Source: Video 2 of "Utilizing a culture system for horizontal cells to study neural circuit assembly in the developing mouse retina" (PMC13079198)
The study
The authors set up a culture of dissociated mouse retina in which horizontal cells, interneurons of the outer retina, can be seen and followed live, to study the growth of their processes (neurites).

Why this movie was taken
It is the second of two live-imaging examples, here following several horizontal cells. Whole retinas from Tg(Cx57icre; Ai14) mice at postnatal day 8 were dissociated and plated without sorting on poly-D-lysine and laminin, with Ara-C to inhibit glial growth. Red is TdTomato, switched on by the horizontal-cell-specific Cre, and marks horizontal cells; it fills the cell and is not an activity sensor. Unlabelled cells in the grey brightfield image are other retinal cells. Single panel, red over brightfield, 20x objective. Yellow arrows mark horizontal cells of interest; an asterisk marks one further cell. The caption gives 97 frames, 30 min apart, over 48 h (the main text says every 15 min). No clock or scale bar is visible in the frames supplied.

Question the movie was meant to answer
How do the marked horizontal cells behave over two days in culture, in shape, position and relation to neighbouring cells, and when do any changes occur?

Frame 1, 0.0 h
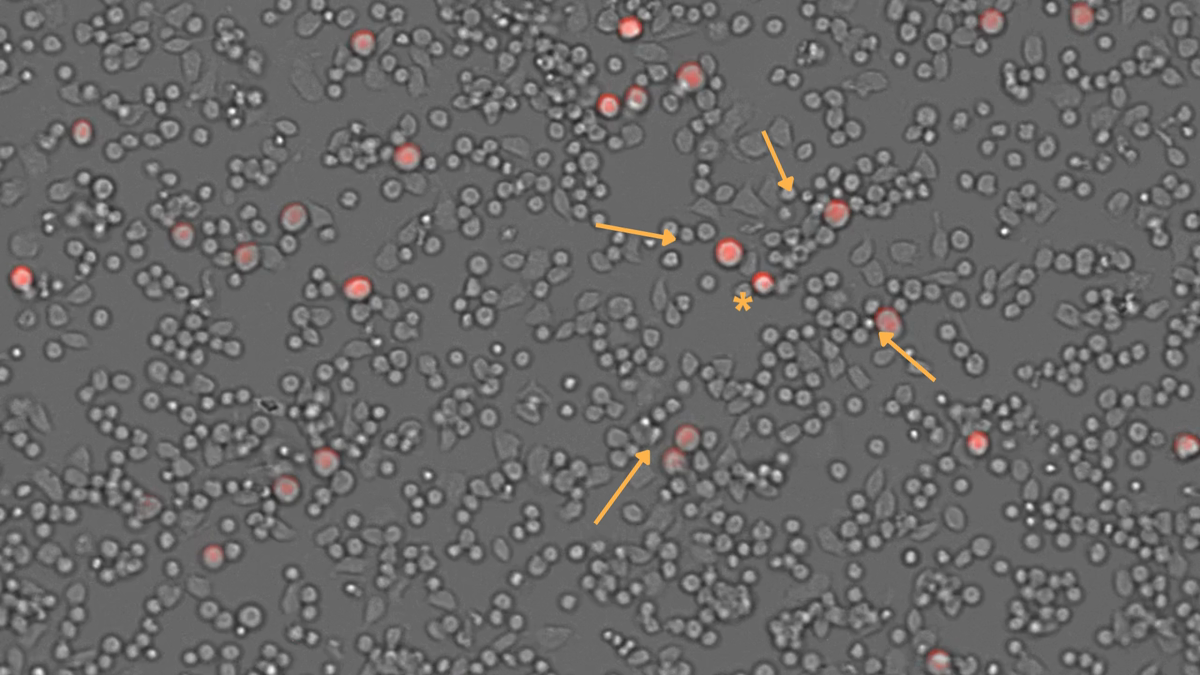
Horizontal cells are inhibitory interneurons of the outer retina. In the intact eye their processes contact photoreceptor terminals and feed signals back, so each photoreceptor's output is weighed against that of its neighbours. At postnatal day 8 these arbors and synapses are still maturing, and dissociation strips most of them away. The culture therefore asks what a horizontal cell can rebuild on laminin, with retinal neighbours scattered around it but without the layered tissue that normally guides it.

At the start, the horizontal cells have attached but are essentially bare cell bodies. TdTomato, which fills the cytoplasm and should reveal processes thick enough to resolve, outlines round or slightly oval somata with no clear neurites. They are a sparse minority, about two dozen among hundreds of unlabelled cells, and most are larger than the small round neighbours, which are probably mainly rods, the commonest cell in mouse retina. Some unlabelled cells already lie flat and angular, perhaps Müller glia spreading on the substrate.

The arrowed cells begin in different surroundings: one beside open substrate, others touching clusters, and two horizontal cells side by side. The asterisked cell is smaller and brighter, possibly more compact or less healthy; one frame cannot tell.

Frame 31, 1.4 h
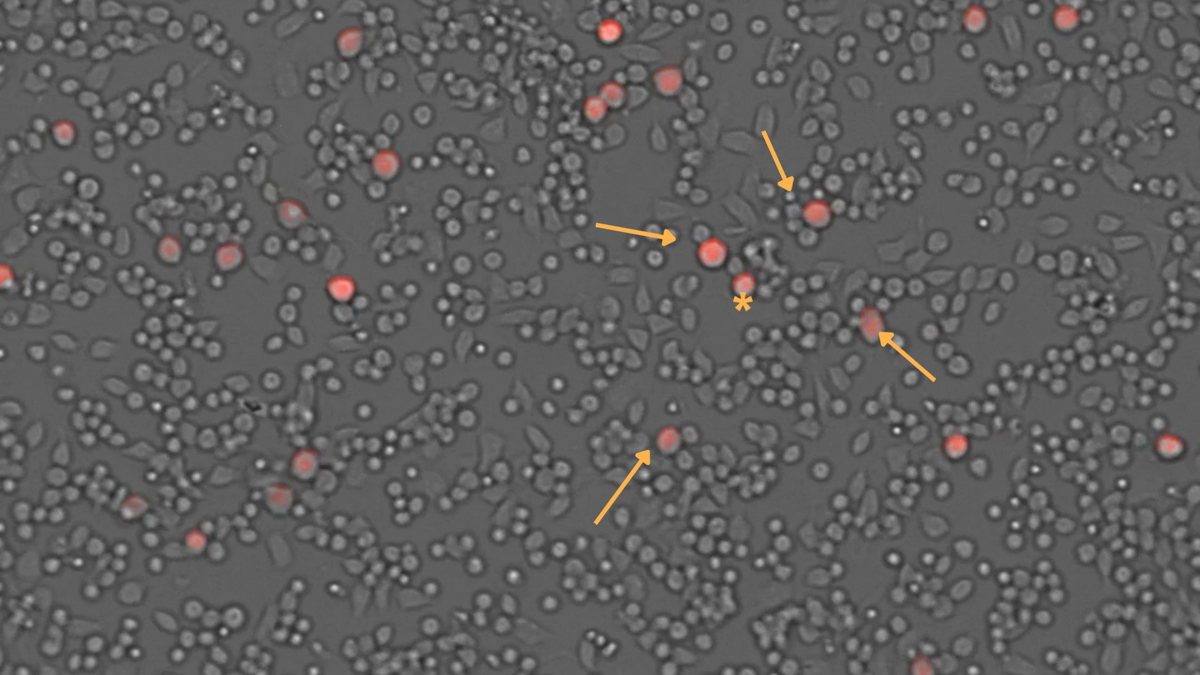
The horizontal cells are still settling onto laminin, and none has yet put out a neurite that TdTomato can resolve. The clearest change is in the arrowed cell at the end of a row of small unlabelled cells: its soma, slightly oval at the start, lengthens within the first 0.7 h and stays long. This is probably adhesion pulling the cell out along one axis, with the actin cortex relaxing from its rounded state. The other arrowed somata change less: the lowest becomes slightly oval by 0.7 h, while the one beside the asterisk stays round, so the cells are not adhering in step.

Of the two adjacent horizontal cells, the fainter one is lost between 0.4 and 0.7 h, leaving its partner in place. So abrupt a loss suggests detachment or lysis, though it could be hidden by overlap.

The asterisked cell remains compact, still beside its arrowed neighbour. The whole field shifts together, which is stage drift rather than migration. Many unlabelled cells look flatter and more angular, so attachment is progressing across the culture.

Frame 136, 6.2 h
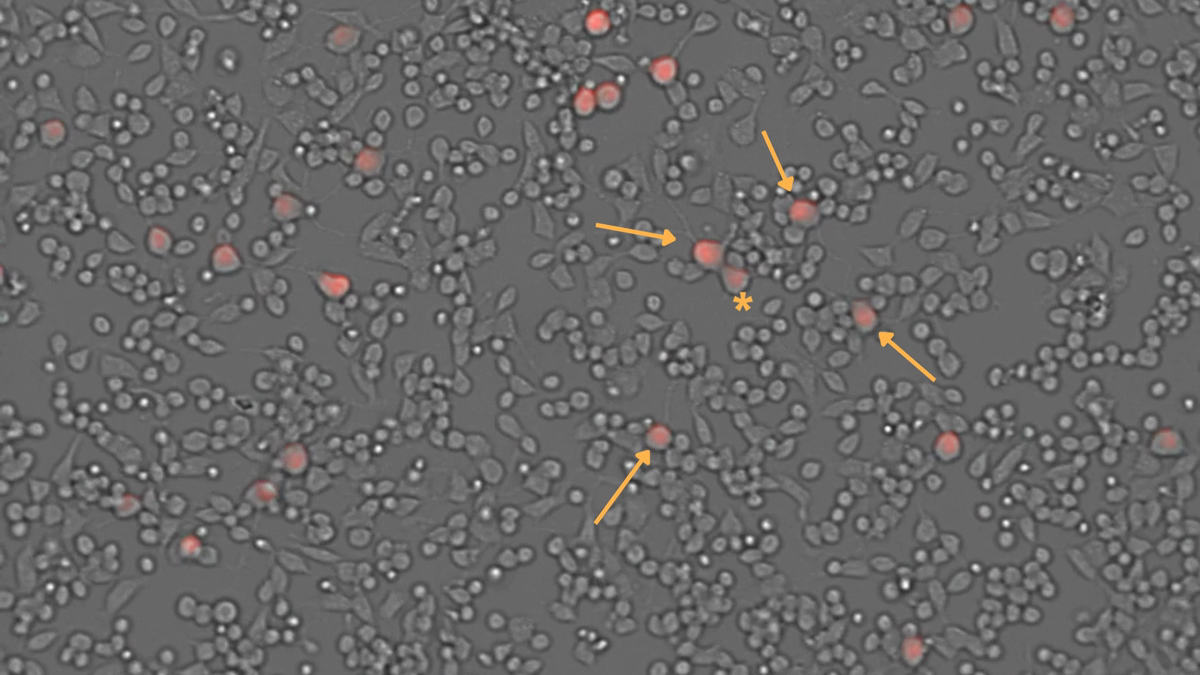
The horizontal cells are moving from attachment to spreading, and fine processes now meet some of them, although TdTomato fills none. The arrowed cell beside the asterisk starts to lose its round outline at about 1.8 h and is angular by 2.5 h. Brightfield shows a fine, straight process meeting it by about 4.9 h, either an early neurite or the process of an unlabelled cell. Elsewhere one bright soma grows a blunt point. A likely cause of the new shapes is integrin adhesion to laminin pulling the cell edge outward.

TdTomato also dims across the field. The total per soma, which spreading alone should not change, falls by about 30% on average and by more than half in the cell at the far right. Because many cells dim together, bleaching or an imaging change is more likely than individual loss of expression. The asterisked cell falls by about half, broadens from about 3.5 h and now touches its arrowed neighbour. That could be spreading or leakage, and its dimming alone does not show that it is failing.

The early oval cell has shortened again, so its elongation was not stable. Unlabelled cells are now angular and spindle-shaped, some with fine processes.

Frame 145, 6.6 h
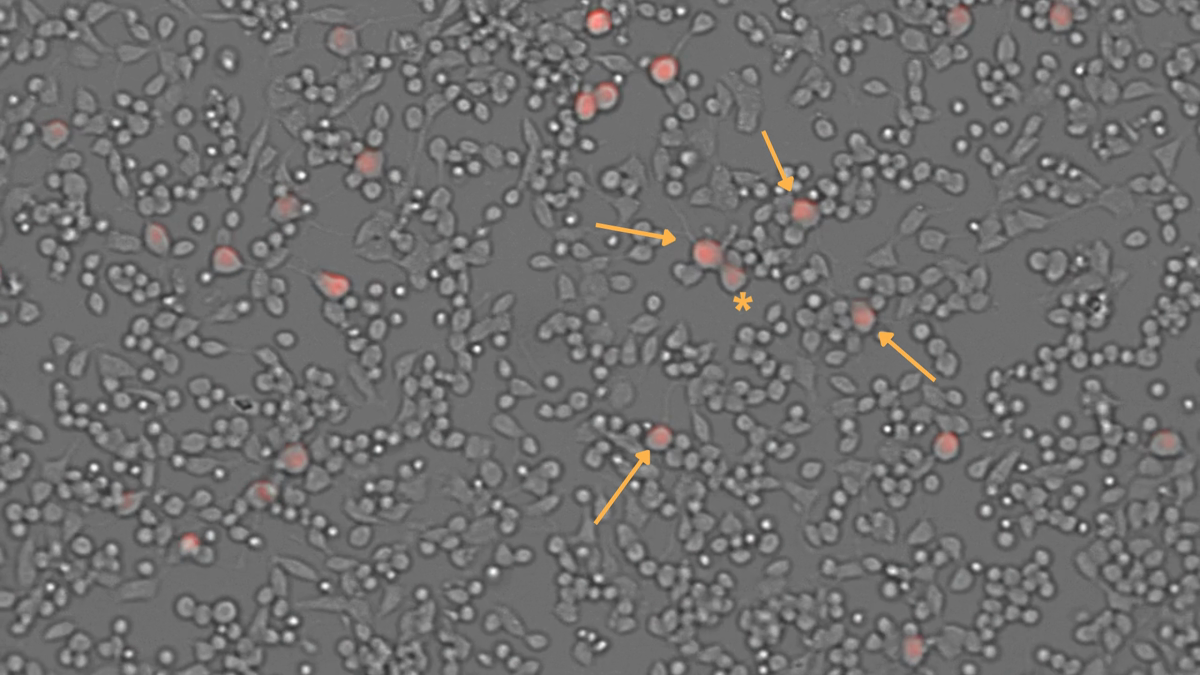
The horizontal cells hold their positions and soma shapes over this short interval, so spreading is slow compared with the 0.4 h step. Their neighbours are livelier: above the central arrowed cells, a flat unlabelled cell changes from a tailed teardrop to a broad, blunt-ended shape, as a cell that is rapidly remodelling its actin-rich edge would, perhaps a Müller glial cell.

The fine, straight process still meets the arrowed cell beside the asterisk, and another runs up from the lowest arrowed cell. Both are present at 6.2 and 6.6 h. They may be early neurites too thin for TdTomato to show, or processes of unlabelled cells that end there.

The asterisked cell stays dim but keeps a smooth, intact outline against its neighbour, which argues against lysis. TdTomato also falls a little further in the arrowed cells, so dimming does not single it out.

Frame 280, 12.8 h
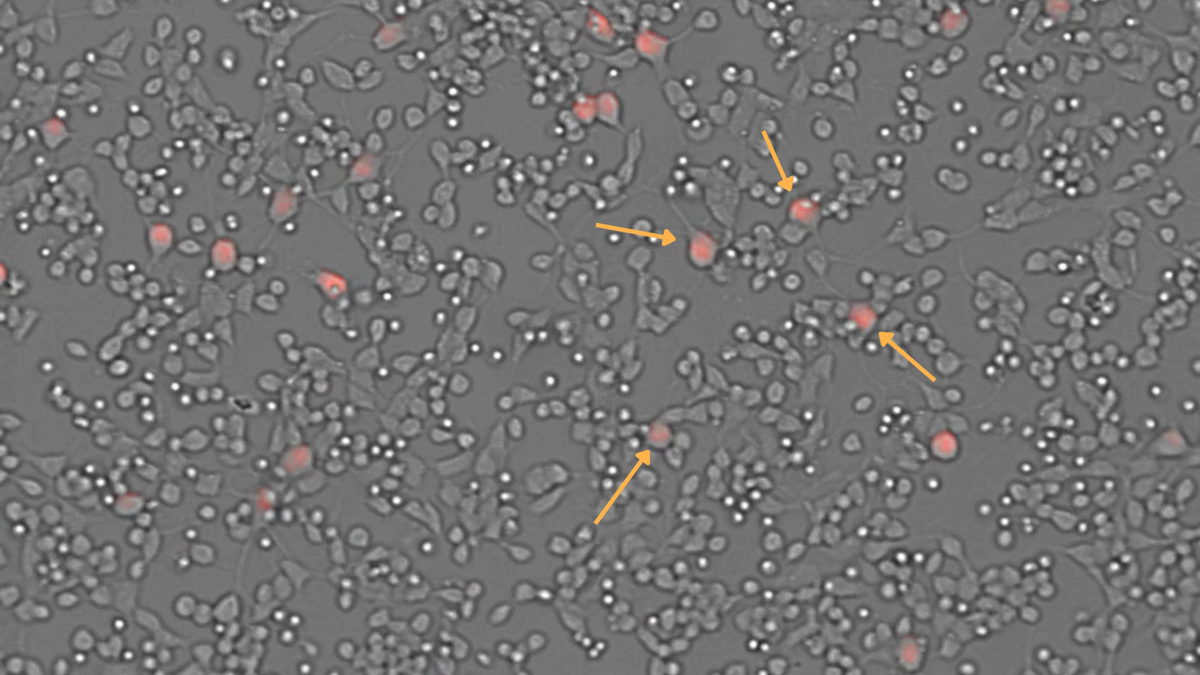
The culture is now sorting survivors from failing cells. The asterisked cell holds its dim, rounded form until 7.6 h, becomes narrow and patchy from 8.0 h, rounds into a granular body at 10.4 h and has lost its TdTomato by 10.8 h, with only faint, debris-like material in its place. Contraction and rounding before loss suggest apoptosis, perhaps after dissociation damage, though no death marker confirms it. Its earlier dimming was no warning: TdTomato falls by half on average in cells that survive this interval, reaching its lowest at about 7.6 h and recovering by 12.8 h. That shared dip coincides with a brighter brightfield image and may be partly an imaging effect. Another horizontal cell, toward the lower left, dims from 7.6 h as bright bodies appear around it and is gone by 9.7 h. Refractile bodies, probably dying cells, also multiply among the unlabelled cells.

The arrowed neighbour survives that loss in place. Its soma becomes oval, tapering toward the fine process seen earlier, which persists to 12.8 h. That alignment favours the process being its own neurite, although TdTomato still does not fill it visibly.

The other arrowed cells stay put, but near the top edge two unarrowed horizontal cells shift and become angular or elongated. The left one travels more than one and a half soma widths, so some somata are already motile.

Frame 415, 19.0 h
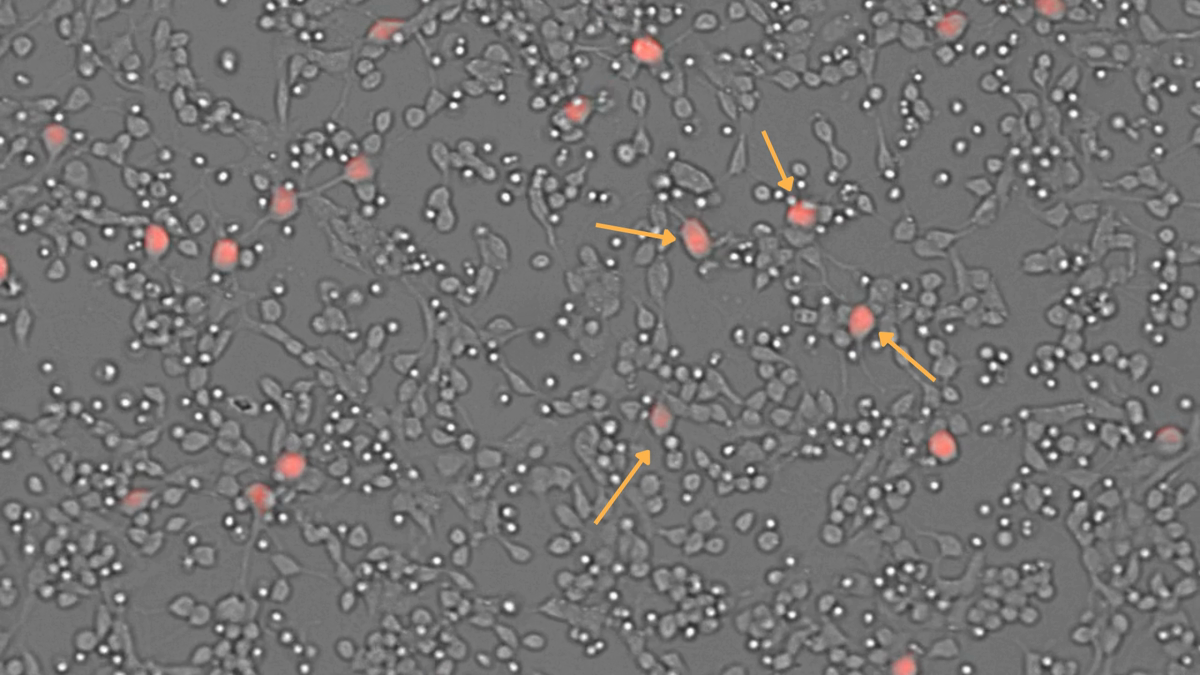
Loss of horizontal cells continues, and it follows a repeated sequence: the soma's TdTomato becomes patchy or holed, the soma rounds into a compact bright body, then the label disappears between one image and the next. One unarrowed cell on the left, tapered and angular at 12.8 h, is round by 13.9 h and gone by 15.2 h. Another near the top edge is lost by 18.0 h, and one of a touching pair is patchy from about 14.5 h, rounds at 17.0 h and is gone by 18.7 h. Contraction followed by sudden loss fits apoptosis ending in membrane rupture, and unlabelled remnants stay where the left-hand cell and the paired cell were, which argues against simple detachment. No death marker confirms it. The pair's partner survives.

All four arrowed cells survive. The cell that outlived its asterisked neighbour becomes a longer oval, while the lowest narrows and shifts by most of a soma width, either migrating or being pulled by its neighbours. TdTomato rises by more than half on average, in every surviving cell measured except the dim one at the far right, where the gain is small. This suggests that the reporter accumulates or that its imaging has changed.

On the left, a straight process clear in brightfield bridges two horizontal cells throughout the interval, becoming more distinct by 19.0 h. It is probably a neurite, but its owner is uncertain and a synapse cannot be inferred.

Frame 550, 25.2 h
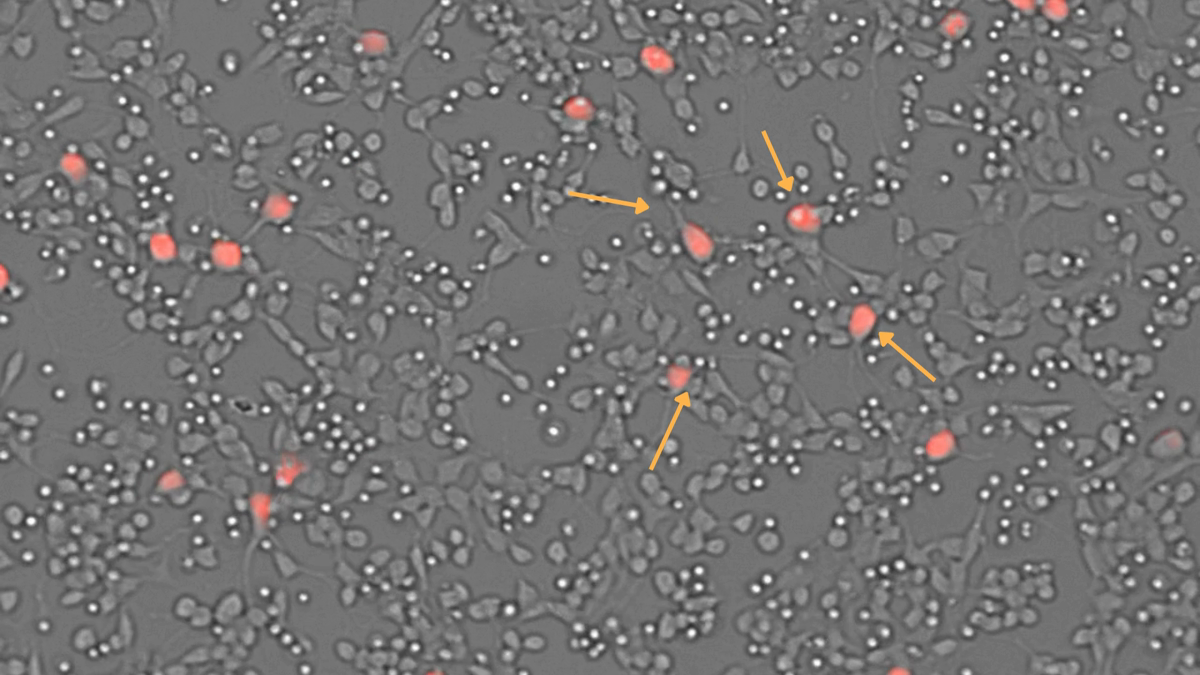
Two processes now run side by side: stable horizontal cells polarise and move while others still die. The arrowed cell that outlived its asterisked neighbour draws its soma to a point at the base of the fine brightfield process, and from 23.2 h the arrow marks that process. TdTomato reaches into the taper, strengthening the case that this is its own neurite.

The lowest arrowed cell moves nearly two soma widths, mostly between 21 and 23 h. Its soma tapers at the leading end and a thin fibre trails from its rear, then it broadens, which favours migration though pulling by neighbours remains possible. The outermost cell of the left-hand group also moves over a soma width toward the others after 21 h.

In the bridged pair, the outer cell becomes irregular by 21.1 h, patchy at 22.2 h, round and bright at 23.2 h, then is gone by 23.4 h, consistent with apoptotic blebbing. The bridge is lost with it, so it may have been that cell's neurite. Its partner survives, with a process visible toward another horizontal cell. At the lower left, another soma turns ragged and patchy from 24.6 h while staying in place, probably the start of the same blebbing.

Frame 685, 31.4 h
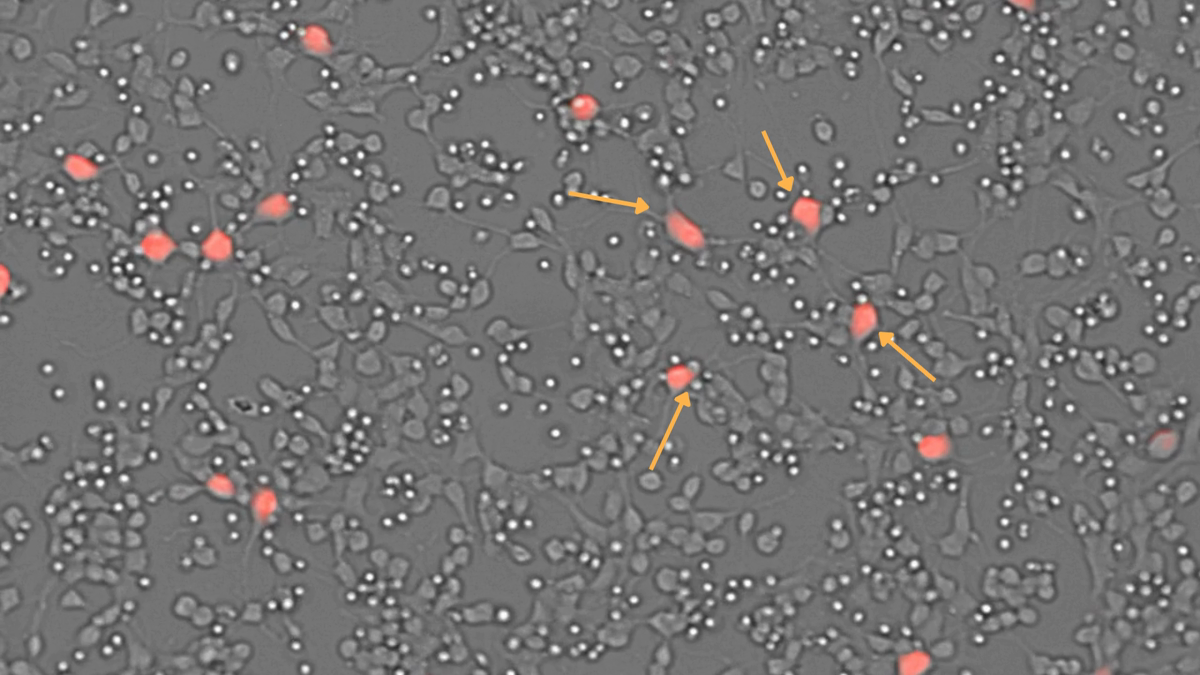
Some horizontal cells now reposition over about two soma widths while others die. At the lower left, a dim cell glides steadily toward its stationary horizontal-cell neighbour, roughly halving the distance between them. Near the top edge, another shifts sideways until about 28.3 h, then halts. Directed or stop-start movement of single cells, while neighbours stay put, favours active migration over drift; whether it reflects attraction between horizontal cells is unknown.

The arrowed cell with the fine process advances about half a soma width toward it, staying tapered. Its soma may be pulled along its own leading process, as in other migrating neurons. On the left, the process joining two horizontal cells persists, and the TdTomato-filled soma tapers into it, suggesting its owner.

The ragged lower-left cell rounds up by 27.3 h and is gone by 28.7 h, completing the blebbing sequence. Three upper cells also disappear: a patchy one by 26.6 h, one that rounds at 29.0 h and is gone by 29.7 h, and one at the top right edge that rounds at 31.1 h and is gone by 31.4 h. All four arrowed cells survive.

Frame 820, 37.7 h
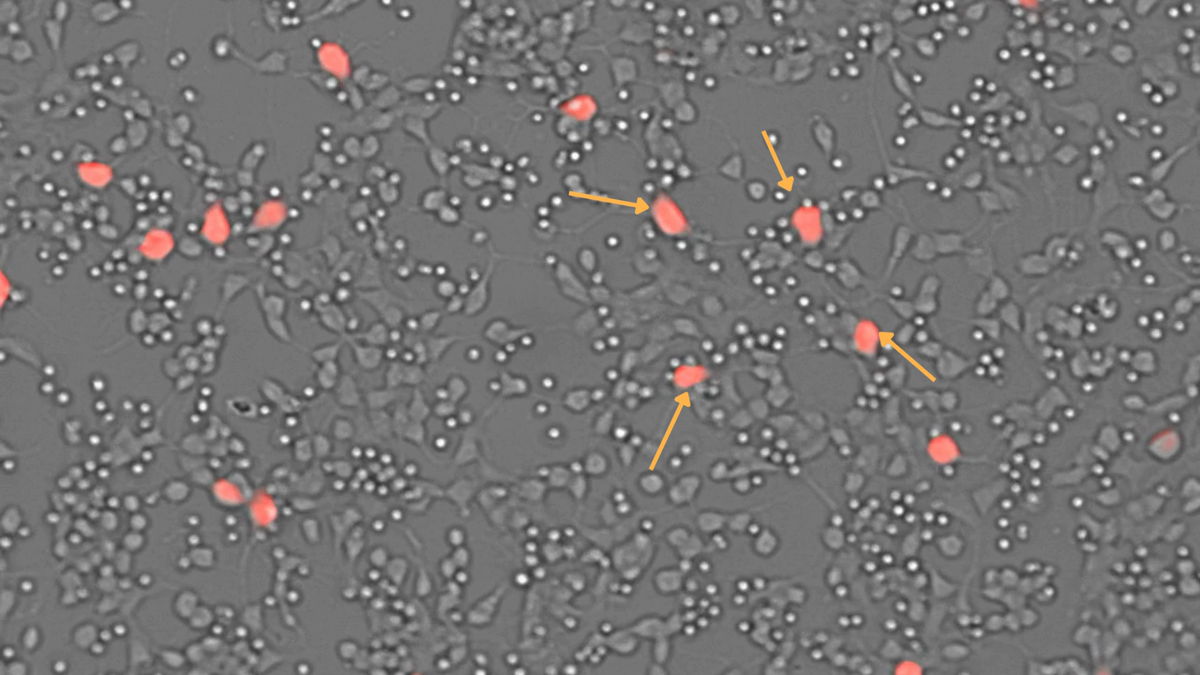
Survival has steadied: every horizontal cell present at 31.4 h is still there at 37.7 h, the first long interval in several without a loss. The most vulnerable cells may already have gone.

The survivors are polarising and moving along processes. In the left-hand group, the middle cell has a fine process in brightfield from the start. Its round soma draws to a point at the base of that process by about 34.6 h, then moves most of a soma width into it, fastest after 36.6 h. Process first, taper next, soma last fits nuclear and somatic translocation, in which cytoskeletal motors pull or push the cell body along a leading process, as in other migrating neurons (PMC11790904). The arrowed tapered cell also continues toward its process, and a fine fibre trails from its rear. The rightmost arrowed cell shifts about half a soma width, and the lowest broadens sideways.

The lower-left pair makes first contact: their somata keep their distance until about 35 h, then the narrow tip of one reaches the dim, TdTomato-filled side of the other at about 35.9 h and stays there. Touching outlines do not show a synapse. Between them and the left-hand group, elongated unlabelled cells retract into a compact clump by 35.6 h.

